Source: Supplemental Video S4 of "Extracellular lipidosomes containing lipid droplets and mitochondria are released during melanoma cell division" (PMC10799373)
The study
The authors use FEMX-I cells, an aggressive melanoma line derived from a patient's lymph node metastasis. These cells have a bipolar or triangular shape with extremities of different lengths. The authors study lipid droplets inside the cells and large extracellular vesicles, using electron microscopy, confocal imaging and live imaging.

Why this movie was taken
It is one of a set of live recordings made to follow lipid droplets and cell extremities around cell division. Unmodified FEMX-I cells, with no drug treatment described, grow on fibronectin-coated glass. They were stained for 2 h with LipidSpot 488 (green), a dye for neutral lipid that accumulates in lipid droplets. Single panel: green widefield fluorescence over phase contrast (grey), 20x objective, 37 °C, 5% CO2. The printed clock is in minutes, 0 to 124; 63 frames, so about 2 min apart. Scale bar 10 µm.

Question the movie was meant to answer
Where are the lipid droplets in these cells, and what happens to them and to the cell extremities over time?

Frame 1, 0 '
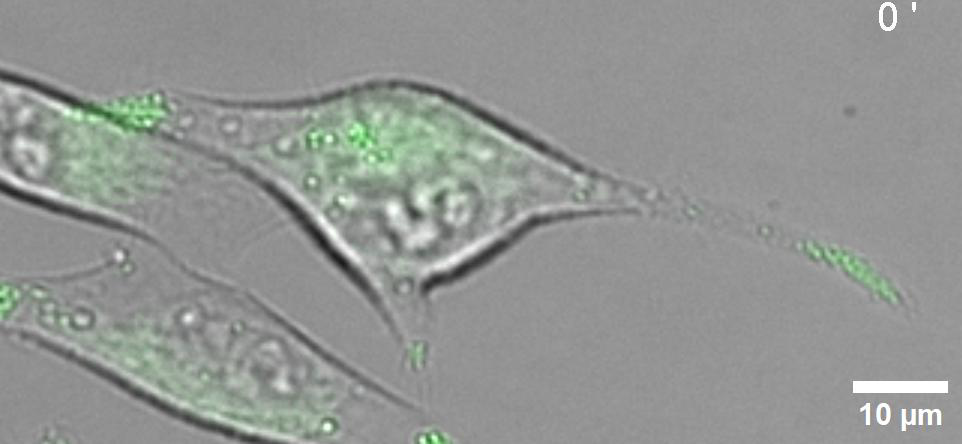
These FEMX-I melanoma cells store neutral lipid, mainly triacylglycerol and cholesteryl esters, in droplets that bud from the ER and are wrapped in a phospholipid monolayer. In other cells, droplets travel along microtubules on kinesin and dynein, and supply fatty acids for energy and membrane synthesis. Cell shape depends on actin, microtubules and integrin grip on the fibronectin. The recording asks where the droplets sit and whether they stay put as extremities extend, retract or are remodelled, possibly around division.

The central cell is spread and roughly triangular, and its irregular, high-contrast internal bodies are probably nucleoli in an intact nucleus, so it looks to be in interphase. It already distributes its lipid unevenly. One group of LipidSpot-positive droplets lies in the cell body beside the presumed nucleus, while another packs the last 10 µm or so of a long, thin process, with only a few droplets along the shaft between. A second process holds a small cluster where its thicker part ends; beyond it, a very thin extension seems to reach the lower neighbour. A third cluster lies where this cell meets its upper neighbour, and its owner is unclear. The hazy signal in the cell bodies probably reflects out-of-focus droplets or weak dye uptake by ER membranes. One frame cannot show whether droplets were delivered to the tips or left there as the cell body moved away.

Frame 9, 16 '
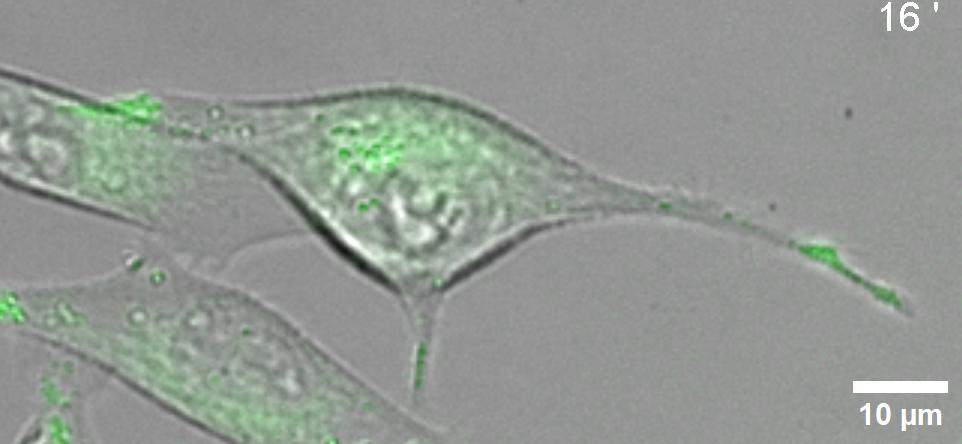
The central cell keeps its droplet stores apart while remodelling the processes that hold them. The long process keeps its tip in nearly the same place, probably through lasting integrin adhesion, and its droplets stay there for all 16 min. They do regroup: from about 10 min the single pack resolves into a swelling and a terminal cluster joined by a thin bridge. Narrowing of the process between them, probably by actomyosin or membrane tension, could squeeze droplets into the wider parts. The short process becomes slimmer, and its droplets line up in single file and shift slightly outward, which fits confinement or microtubule transport.

Beside the nucleus, droplets change neighbours between frames but remain clustered, so they are mobile yet locally retained. No mass transfer between body and tips is visible; a slow trickle could be missed. The presumed nucleoli persist and the cell stays spread, so mitosis is not evident. Part of the droplets' changed contrast is a focus shift, so their brightness does not measure lipid content.

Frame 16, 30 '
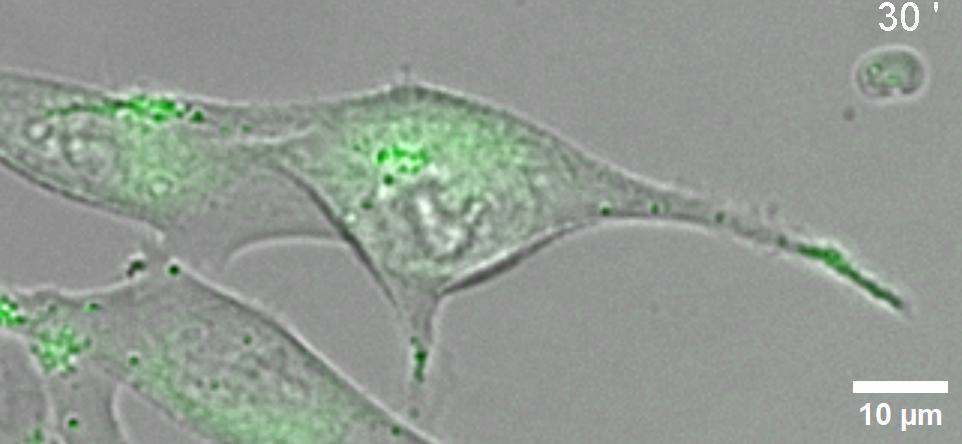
The central cell gathers its perinuclear droplets while keeping its peripheral stores in the processes. By about 20-24 min the loose group has tightened into a compact cluster beside the nucleus and stays there, probably drawn by dynein toward a centrosomal region, though focus may exaggerate the packing.

In the long process, the two packs rejoin by about 20-24 min into one continuous, tapering array, while its tip holds position. The earlier separation was therefore temporary, not a lasting constriction. Droplets in the short process spread toward its base, then regroup by 28-30 min, fitting bidirectional transport within a confined space. No bulk exchange with the cell body is visible. The nucleoli and spread shape persist, so there is still no sign of mitosis.

A rounded body about 7 µm across, containing LipidSpot signal, enters from outside the field from about 24 min. It could be a large extracellular vesicle or a cell fragment; its source was not recorded, and the central cell's tip did not release it.

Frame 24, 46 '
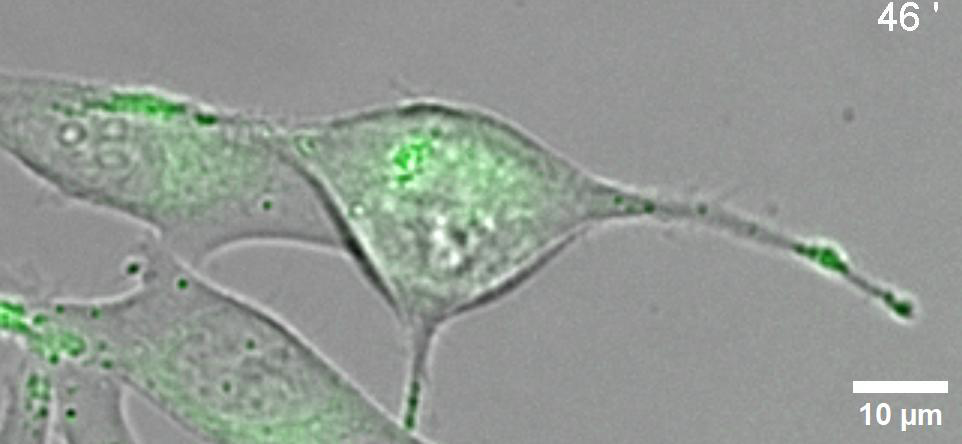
The central cell is drawing its body into a more compact, probably thicker shape, while leaving lipid stores out in its slender processes. From about 40 min its margins become sharper and higher in contrast, and its tapered shoulders narrow into abrupt junctions, including the broad region toward the upper neighbour. Cortical actomyosin tension with partial loss of adhesion could cause this. It could be early pre-mitotic rounding or ordinary contraction: the presumed nucleoli change shape but remain visible, so mitotic entry is not established.

The long process keeps its tip anchored while its droplets partly separate by 36-38 min, rejoin around 40 min, then form a swelling and a terminal knob joined by a thin bridge by 44-46 min. This again looks like reversible confinement. The short process first broadens, at 32-42 min, probably as cytoplasm enters it, and its droplets move about 6 µm outward by 38 min. They then stay near its far end as it slims at 44-46 min, so the outward step comes before the narrowing and is more likely transport or flow than squeezing. The perinuclear cluster rearranges but persists, with no bulk exchange with the tips. The rounded lipid-containing body drifts out of the field.

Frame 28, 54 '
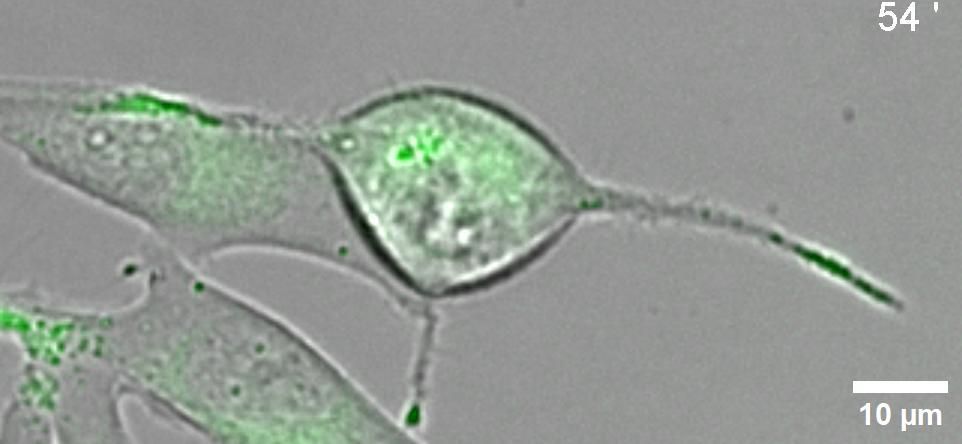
The central cell is now clearly rounding up, drawing its body off the substrate while its processes stay attached. Its flat sides bulge into arcs, its edge contrast strengthens, and its lower corner pulls back from the short process, leaving a slender strand with fine side fibres, probably retraction fibres held by residual adhesions. Cortical actomyosin tension and rising hydrostatic pressure would explain this. Pre-mitotic rounding is now more likely, but no condensed chromosomes are resolved and dense, nucleolus-like bodies remain.

The peripheral lipid does not follow the retreating body. In the short process, the file of droplets compacts into a terminal knob by 50 min, leaving the shaft nearly clear; in the long one, two packs merge again by 54 min. The perinuclear cluster rearranges but stays put.

The upper neighbour migrates into the space the rounding cell gives up. Its margin extends along the retreating cell and its nucleolus advances about 3 µm, so the whole cell body moves. One of its droplets goes about 9 µm the same way, outpacing the nucleus, so transport or flow toward the leading margin probably adds to carriage.

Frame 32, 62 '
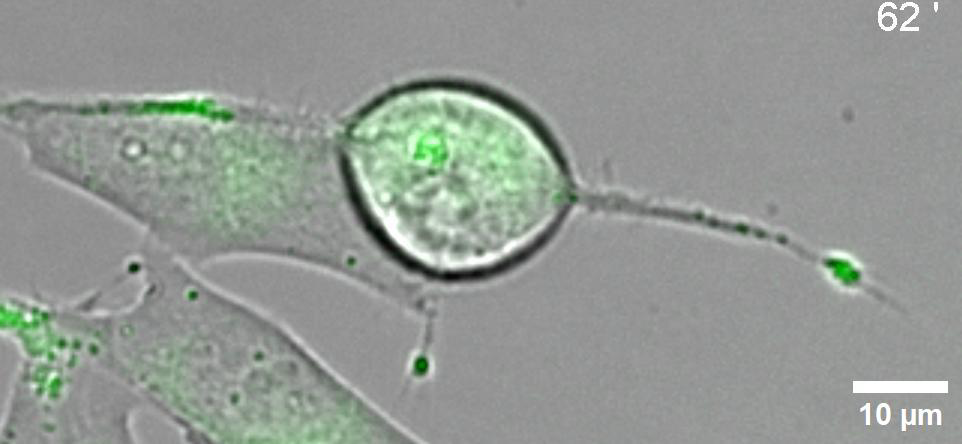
The central cell keeps rounding while its processes lose cytoplasm and concentrate their lipid into terminal swellings. In the long process, the tapering droplet array shortens from its outer end and by 60 min is a globule about 4 µm long. A fine strand still reaches the old tip position, so the adhesion holds as a probable retraction fibre while the cytoplasm withdraws. A few droplets line up in the shaft, separated from the globule by a thin, nearly clear neck. Membrane tension could drive this pearling; detachment is not shown. The short process's knob also moves about 5 µm toward the body, leaving a faint fibre, but its link to the cell is no longer resolved.

The perinuclear cluster tightens yet stays in the body. Nucleolus-like bodies are less distinct at 62 min, compatible with mitotic entry but also with thickening or defocus.

The upper neighbour keeps migrating toward the rounding cell: its nucleolus advances about 4 µm and its rear draws in. The lipid pack along its upper edge begins to slide the same way after 56 min, also by about 4 µm, so it may simply be carried. The neighbour's lone droplet advances until 58 min, then reverses about 4 µm against this motion, favouring bidirectional transport over passive carriage.

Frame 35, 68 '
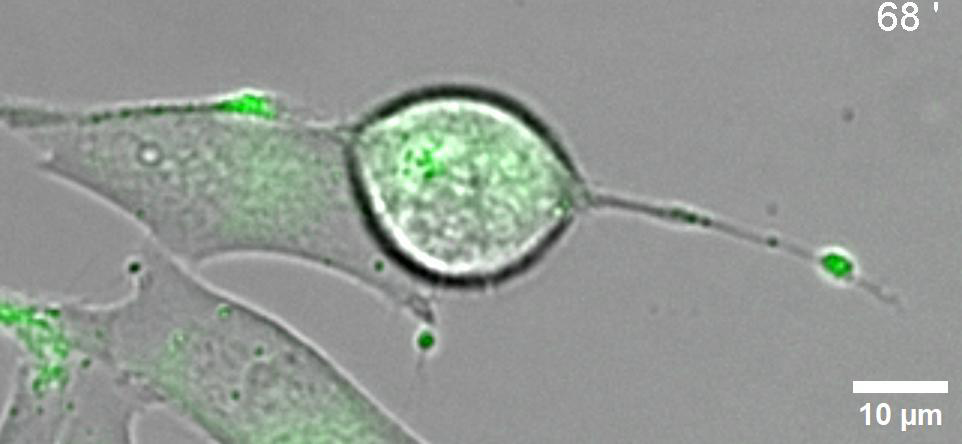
The central cell keeps rounding, and its nucleus may now be losing interphase organisation. By 68 min its nucleolus-like bodies give way to a more evenly granular interior, which fits mitotic entry with nucleolar disassembly, though thickening or defocus could contribute and no chromosomes are resolved. Its perinuclear droplets form a tight ring at 64 min, then loosen into separate droplets by 68 min while staying in the same region, possibly as interphase microtubules reorganise.

The long process smooths and thins, gathering its shaft droplets into a small bulge and one outlying bead, as expected from tension-driven pearling. Its terminal globule stays out on the shaft. The short process's knob moves in about 2 µm, mostly after 66 min, so its strand still transmits pull; whether it links to this cell or the neighbour is unclear.

The lipid pack along the upper neighbour's edge compacts and advances about 5 µm toward the rounding body, with a thin strand ahead of it. The migrating neighbour's nucleolus advances only about 2 µm meanwhile, so the pack is no longer just riding on that cell. This favours a third process of the central cell being pulled in, though a neighbour's store moved separately is still possible.

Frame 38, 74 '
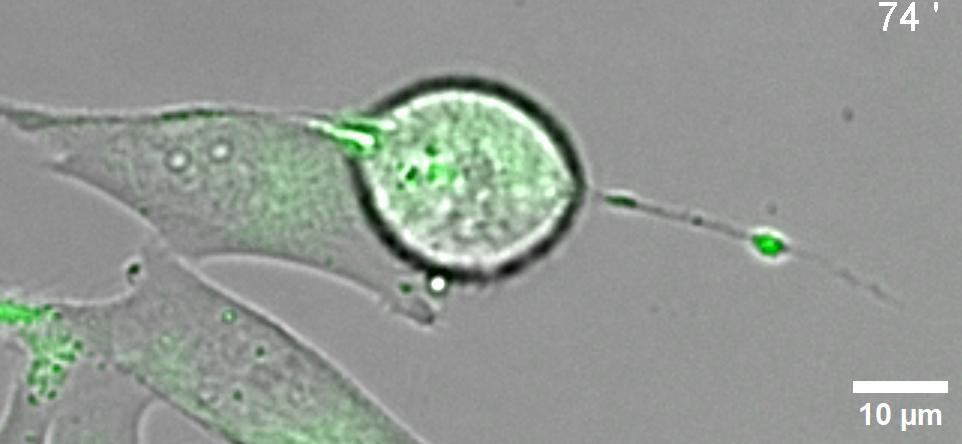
The central cell is now reeling its peripheral lipid back in as it nears a sphere. All three lipid-laden ends move toward the body, with the largest steps mostly at 72-74 min. In the long process, the globule, bead and inner bulge each travel about 7-8 µm while roughly keeping their spacing. The shaft is therefore probably shortening into the body, rather than single droplets running along microtubules; cortical and membrane tension could drive this. A lengthening, probable retraction fibre still marks the old tip.

The pack along the upper neighbour's edge moves about 11 µm and meets the rounded cell at 74 min, which favours a third retracting process over a neighbour's store. The short process's knob moves about 6 µm to the cell margin, turning refractile as it probably lifts, so it too likely belongs to this cell. Contact is clear; fusion of contents is not.

Internal droplets cluster at 70 min, then disperse locally. Nucleoli remain unrecognisable, so mitotic entry is more likely, though no chromosome plate is resolved.

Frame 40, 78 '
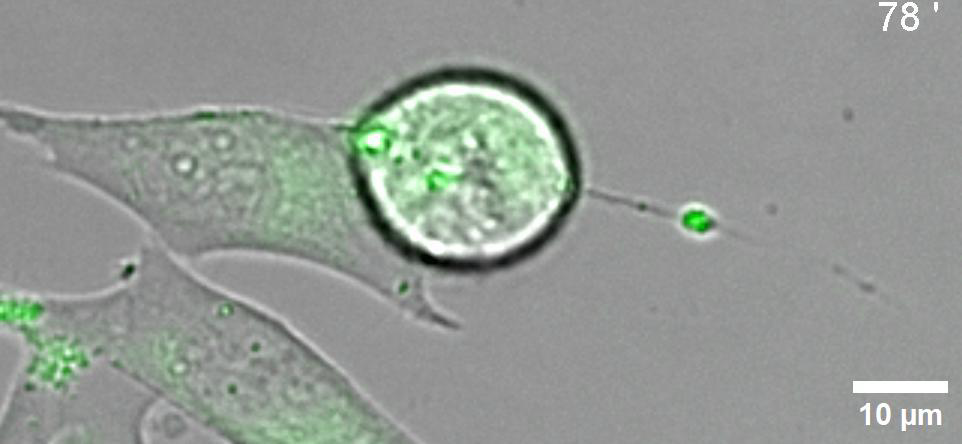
The rounding cell is now taking its processes, and probably their lipid, into the body. The long process keeps shortening: its globule comes in about 8 µm, a little faster before 76 min, and its bead about 6 µm. The inner bulge reaches the cell margin by 76 min and is no longer separate at 78 min, when a LipidSpot-positive spot sits just inside the shaft's base. This supports the shaft being resorbed from its base. Beyond the globule the retraction fibre breaks or thins below detection by 76 min, leaving an isolated strand of about 5 µm on the substrate toward the old tip.

The upper pack condenses into a globule within the cell's outline, strengthening its assignment to this cell. The short process's knob disappears at the margin by 76 min, probably absorbed or lifted over the body.

Internal droplets rearrange but remain on one side. A darker, irregular central zone appears beside them at 78 min, but it does not identify chromosomes: in another recording of these cells in similar contrast, separated chromosome masses look brighter than the cytoplasm, not darker. Mitotic entry still rests on the rounding and the lost nucleoli.

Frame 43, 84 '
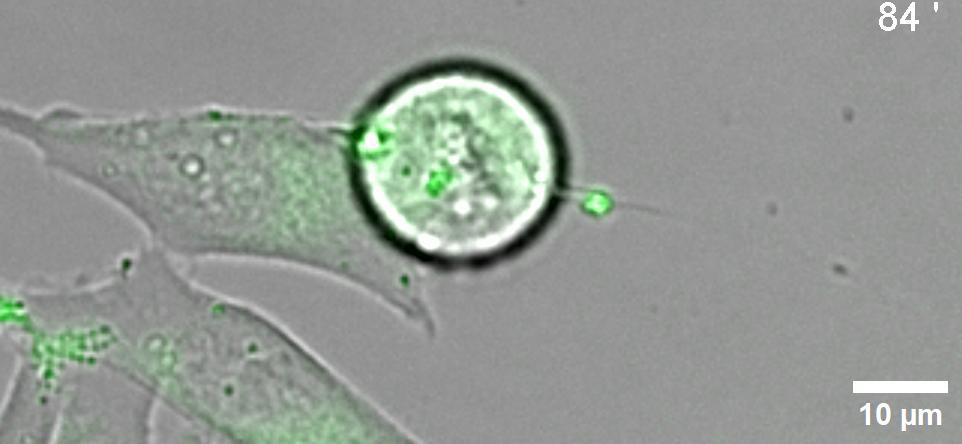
The cell has almost finished drawing in its long process and is now nearly spherical. The lipid-laden globule travels about 10-11 µm in 6 min, slowing at 80-82 min before its largest step, and ends about 3 µm from the margin. The small bead ahead of it reaches the margin at 82 min and is no longer separate at 84 min, so the shaft is probably still being resorbed from its base. The pointed corner there smooths away, as expected when cortical tension dominates. The isolated strand left on the substrate contracts onto its inner end: its outer spot moves about 3 µm and joins the inner one by 82 min, and the compact remnant then stays still. Recoil of a stretched membrane strand around a residual adhesion would explain this better than pull from the cell, as no fibre to it is resolved.

The former upper pack stays as a refractile LipidSpot-positive globule just inside the edge, so retrieved lipid has not visibly mixed with the cytoplasmic droplets. Those reshuffle but stay clustered beside the dark, irregular central zone. The chromosomes themselves remain unresolved; rounding and nucleolar loss fit prometaphase, and neither a plate nor anaphase is visible.

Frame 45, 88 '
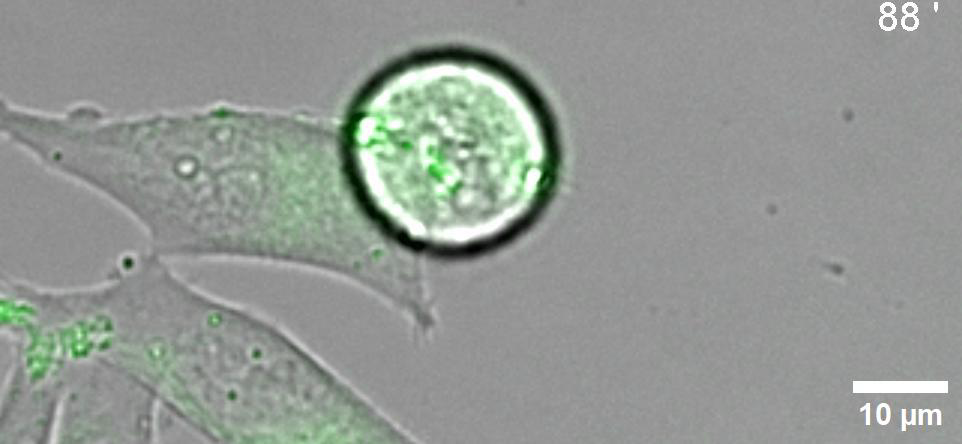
The rounded cell completes the retrieval of its long process, bringing that process's lipid store to its own margin. The globule covers the last 3 µm or so by 86 min, when it sits on the surface as a refractile knob. By 88 min it lies flush within the outline, with no shaft or outer fibre resolved. Resorption of the last neck into the taut cortex is the likely cause, though merging of contents is not proven and the globule could still lie on the surface.

Peripheral lipid now sits at two nearly opposite edges, where the former processes met the body. The upper pack shows separate LipidSpot-positive spots extending inward, perhaps starting to rejoin the cytoplasm. Central droplets spread from a compact clump into a loose chain but stay on their side.

The cell's diameter barely changes and it shifts about 1 µm after 86 min, as expected with weakened anchorage. The dark central zone is less distinct at 88 min, so chromosome arrangement remains unresolved; no elongation or furrow is visible.

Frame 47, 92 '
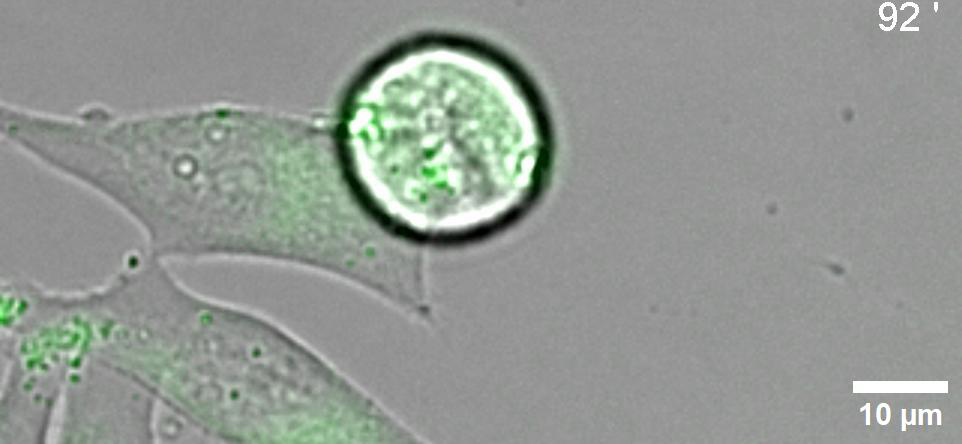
The rounded cell holds its spherical shape while its interior keeps rearranging, as a prometaphase cell attaching chromosomes to its spindle would. A dark diagonal zone crosses from the centre toward the lower edge at 90-92 min, but it is not good evidence for a metaphase plate. In another recording of these cells, the separated chromosome masses look brighter than the cytoplasm, and dark streaks this strong come and go in the present cell. It may be cytoplasm between organelles or a focus effect. No anaphase separation or furrow is visible.

The central droplets clump at 90 min and loosen by 92 min, but stay on one side of the cell, leaving lipid unevenly placed should it divide across that asymmetry. Exclusion by a spindle is a possible reason, but no spindle is seen. The two retrieved stores stay near opposite edges; the upper one has loosened into several spots reaching slightly inward, without dispersing through the cytoplasm.

The cell shifts about 1.5 µm toward the neighbour's upper margin, mostly after 90 min, consistent with loose anchorage and residual tethers.

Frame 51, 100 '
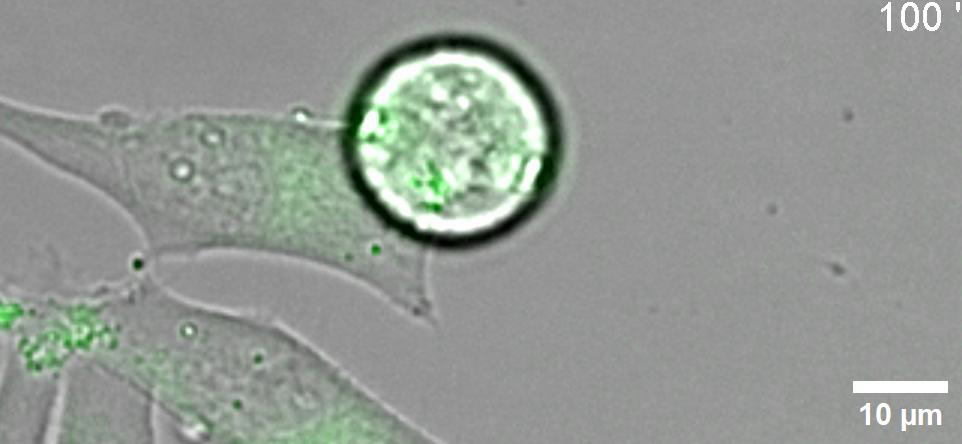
The rounded cell pauses in shape but not inside, as expected of a mitotic cell still attaching and aligning its chromosomes. Its outline stays nearly circular, without elongation or a furrow. The interior is mottled at 94 min. At 96 min a narrow, brighter upright line about 8 µm long crosses the centre, then breaks into fragments by 98 min and is gone at 100 min. It has the contrast that chromosome masses show in another recording of these cells, so it could be an edge-on plate passing through focus. One clear frame, with droplet halos close by, is weak evidence.

Its central droplets reshuffle but stay on the same side, and the two retrieved stores remain near opposite edges. Little lipid has redistributed 12 min after retrieval.

The neighbour, apparently in interphase, moves its droplets further. One travels about 4 µm into its pointed corner by 96 min and returns by 98 min with little margin movement, which fits bidirectional microtubule transport. Another LipidSpot-positive body advances about 8 µm along the upper margin toward the rounded cell, turning refractile; it may be internal cargo or a surface particle.

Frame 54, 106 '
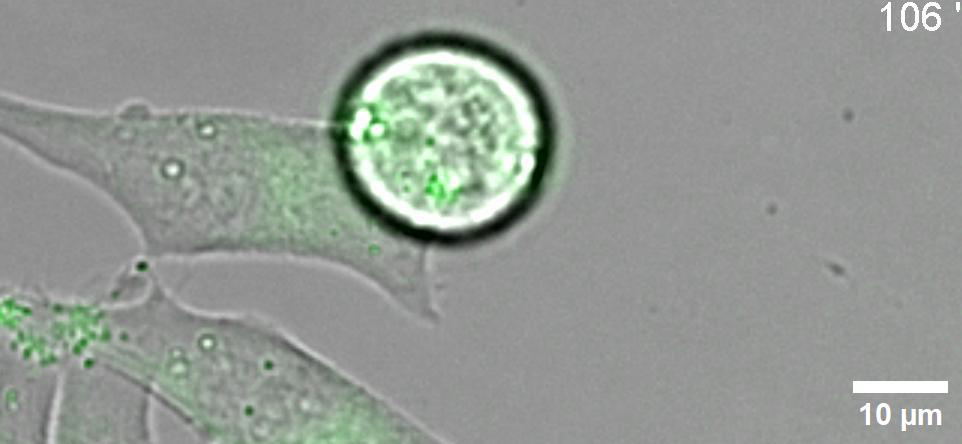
The rounded cell holds its mitotic-looking shape while still recovering material along a tether to its surroundings. The refractile LipidSpot-positive body on the neighbour's upper margin advances about 2-3 µm by 104 min, riding a thin strand that ends on the rounded cell. By 106 min it is no longer separate, and the upper retrieved store at that edge is brighter and more refractile. It is therefore probably a remnant of the retracted upper process pulled in along a retraction fibre, rather than neighbour cargo as I allowed earlier; whether it has fused is not resolved.

Inside, bright and dark patches change from frame to frame and turn finely granular by 106 min. Chromosomes may still be aligning or the spindle rotating, but no plate, elongation or furrow is established. The droplets stretch into a chain toward the centre, leaving one near the middle at 106 min, yet most stay clustered on their original side, so the lipid remains asymmetric.

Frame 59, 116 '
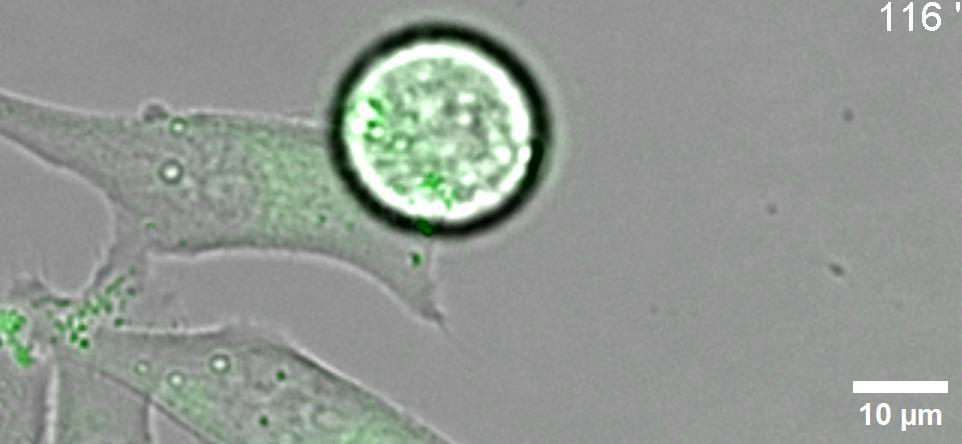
The rounded cell stays in its mitotic-looking state while the upper retrieved store starts to mix with its cytoplasm. From about 112-114 min the refractile globule breaks up into separate LipidSpot-positive droplets that spread about 4 µm inward, so at least part of this lipid is probably inside the cell. The opposite store remains at its edge, and the central droplets rearrange close to the lower margin. The interior stays granular, without a plate, elongation or furrow. Nearly 50 min after its nucleoli were lost, this is not an unusual wait: in two other recordings of these cells, roughly 40 and 60 min pass between nucleolar loss and anaphase elongation.

In the underlying neighbour, a droplet moves about 4 µm into the pointed corner by 110 min, then shuttles near the rounded cell's rim, where another spot persists from 108 min. That spot could be neighbour cargo or a remnant of the short process.

The lower cell releases its pointed contact by 110 min and flattens that margin. The lipid bead at the junction moves about 4 µm into the upper neighbour, which extends a protrusion toward the droplet-rich process advancing from the side; the bead's original owner is unclear.

